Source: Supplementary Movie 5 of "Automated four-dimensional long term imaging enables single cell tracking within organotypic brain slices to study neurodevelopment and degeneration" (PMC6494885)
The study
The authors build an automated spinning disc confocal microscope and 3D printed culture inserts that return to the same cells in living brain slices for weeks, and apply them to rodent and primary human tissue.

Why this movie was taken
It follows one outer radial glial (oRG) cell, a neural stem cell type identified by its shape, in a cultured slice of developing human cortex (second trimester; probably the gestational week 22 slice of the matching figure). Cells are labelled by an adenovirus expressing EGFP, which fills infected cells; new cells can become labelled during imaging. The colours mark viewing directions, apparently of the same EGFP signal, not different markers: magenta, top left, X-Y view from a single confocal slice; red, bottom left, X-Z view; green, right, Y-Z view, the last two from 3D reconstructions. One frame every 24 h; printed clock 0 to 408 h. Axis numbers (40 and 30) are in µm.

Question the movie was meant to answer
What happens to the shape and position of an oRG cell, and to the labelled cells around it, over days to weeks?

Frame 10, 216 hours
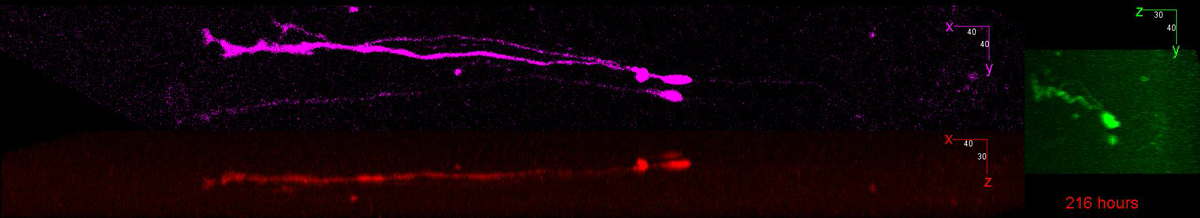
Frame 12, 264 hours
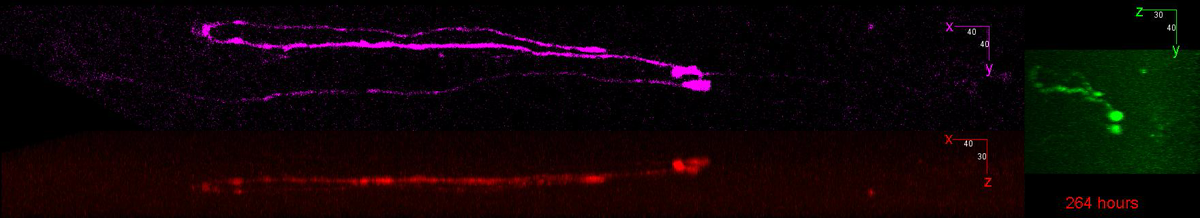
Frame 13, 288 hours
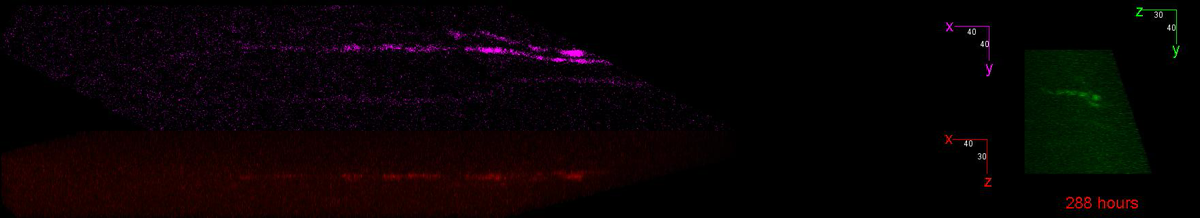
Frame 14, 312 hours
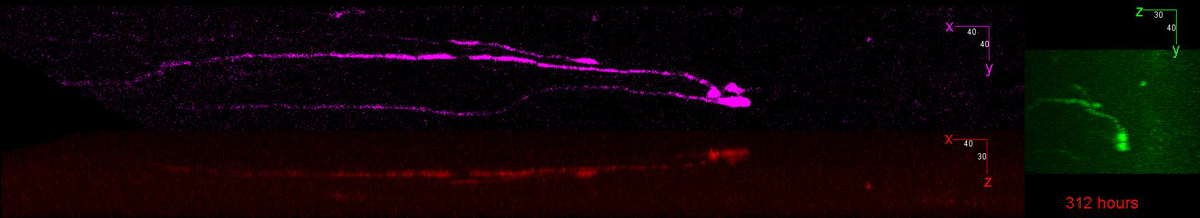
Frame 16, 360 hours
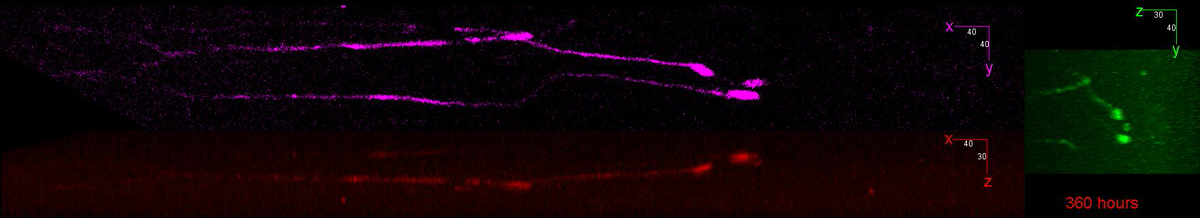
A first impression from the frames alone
A labelled body moves along a persistent radial-type fibre in bouts separated by a pause of days. Seen: a body appears about 90 µm forward by 240 h, holds nearly the same place at 264 and 312 h, advances about 70 µm by 336 h, then about 10 µm, then about 15 µm a day, while reference spots barely move lengthwise. The other somata move the opposite way during part of this time. Known: fibre-guided rodent cortical neurons in culture move far faster on average. Inference: it could be a young neuron using a sibling's or neighbour's fibre with long rests, a progenitor translocating intermittently, or a slow glial-lineage cell. Multi-day pausing on one human fibre is hard to see without imaging this long.

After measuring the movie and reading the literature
Uneven cell travel along a human glial fibre
In one living slice of fetal human brain, one labelled cell body moves unevenly along a stem cell's long fibre over a week, but its apparent three-day rest is not secure, because the stem cell and a bend in a neighbouring fibre were sliding backwards at the time.

A neural stem cell in a slice of fetal human cortex extends a long fibre, and a labelled body travels along it. Is that body a distinct cell, and does it rest for days between bouts? The decisive tests, two-colour labelling, minute-scale imaging and fate markers, cannot be run on this movie. All that follows concerns one body in one slice.

The body is real. It is present in 8 of 8 frames from 240 to 408 h, with matching lengthwise positions in the XY slice and the XZ reconstruction. Against debris spots that scatter by only 2-4 px, it stays within about 15 px from 240 to 312 h, advances about 62 px (about 60 µm on the movie's axis) by 336 h, then 9-14 px a day. One of seven daily steps is large, and that step is the largest in all three frames of reference (62, 54 and 76 px).

The pause is weaker than it looks. While the body holds its place, the presumed stem-cell soma retreats 52-78 px (its 240 h position is ambiguous), and a bend in a separate fibre retreats 72 px. In the better-resolved part, 264-312 h, the body gains about 32-50 px on them. Two facts speak against simple sliding: the forward tip of the main fibre stayed still from 216 to 264 h, and a bend can travel without its fibre moving. So a rest on the fibre is neither shown nor excluded. In the soma frame the slow phase is 336-408 h.

It is probably a separate cell. Body and fibre are resolved side by side at 264 and 312 h. In Fig. 5e, a time point missing from the movie shows the marked body further on and the fibre's kink left empty. But the two overlap at 336-408 h. The body touches the soma cluster at 240 h, so it may be a daughter in its own process; no division was caught and its type is untested, as is any mechanism. Movie 4 offers one tentative similar jump among two bodies followed.

The core is published: the authors mark this body as a migrating cell using the oRG as a scaffold, and note slow migration needing finer sampling. Stop-go radial migration and 24-48 h pauses are known from macaque and mouse; rodent fibre-guided neurons in culture move far faster. What remains new is modest: daily step sizes for one cell, and a caution that its pause depends on the reference. The movie axis and figure scale bar also disagree about two-fold, so every µm value is provisional.

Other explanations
First, for the remaining 25%: 
1. Different cells at successive positions (about 13%). For: 24 h gaps, new cells keep becoming labelled (+10 per day in the slice). Against: one body per frame on this stretch, none left behind.
2. Varicosity or bulge of the original fibre (about 8%). For: overlap with the fibre at 336-408 h. Against: separation at 264 and 312 h, empty kink at 456 hpi.
3. Drift or tissue deformation making all the motion (about 4%). For: soma and bend move back about 70 px in 240-312 h. Against: the 312-336 h step is 62 px against spots, 54 against the soma, 76 against the bend.
Second, within 'separate cell' (75%), who it is cannot be told from the movie:
a. oRG daughter or progenitor translocating in its own process (about 40 of the 75). For: contact with the cluster at 240 h, long thin forward process, virus said to label 'non-post-mitotic cells'. Against: no division seen, no HOPX/SOX2.
b. Newly labelled neighbour, young neuron or glial-lineage cell using the oRG fibre (about 35 of the 75). For: the authors' reading. Against: first seen touching the cluster; far slower than published neurons, though health and age of the slice could slow any cell.

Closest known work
Nearest: PMC6494885 (source, opened): same cell, same claim of slow migration on an oRG fibre. Left as new: only the daily step sizes and the dependence of the 'pause' on reference frame.
PMC7596244 (opened, passages): macaque slices; saltatory radial locomotion with pauses, early postmitotic neurons pause 24-40 h, mouse 48 h; average 6-12 µm/h. Same: stop-go radial movement and day-long pauses. Differs: 1.5 h sampling, far faster, the long pause comes before migration.
PMC2440755 (opened, passages): rodent fibre-guided neurons in culture, about 50 µm/h, slow ones 6-26 µm/h. Same: steps and rests on a fibre; differs in speed and timescale.
PMC7467727 (opened, passages): human oRG translocation and scaffold role; no week-long passenger track.
PMC11098750 (opened, passages): human basal radial glia translocate, divide, and guide newborn neurons; no multi-day passenger track.
PMC7822038 (opened, passages): review of glia-guided migration.

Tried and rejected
Single-slice focus artefact: rejected, XZ peaks match XY. Global registration drift: rejected, debris SD 2-4 px. Fixed varicosity: disfavoured. Three-day arrest as stated: not accepted, because soma and neighbouring bend move back, though the static fibre tip speaks the other way. Matching Movie 5's cells inside Movie 4: the template script produced no output, and nothing was concluded from it.

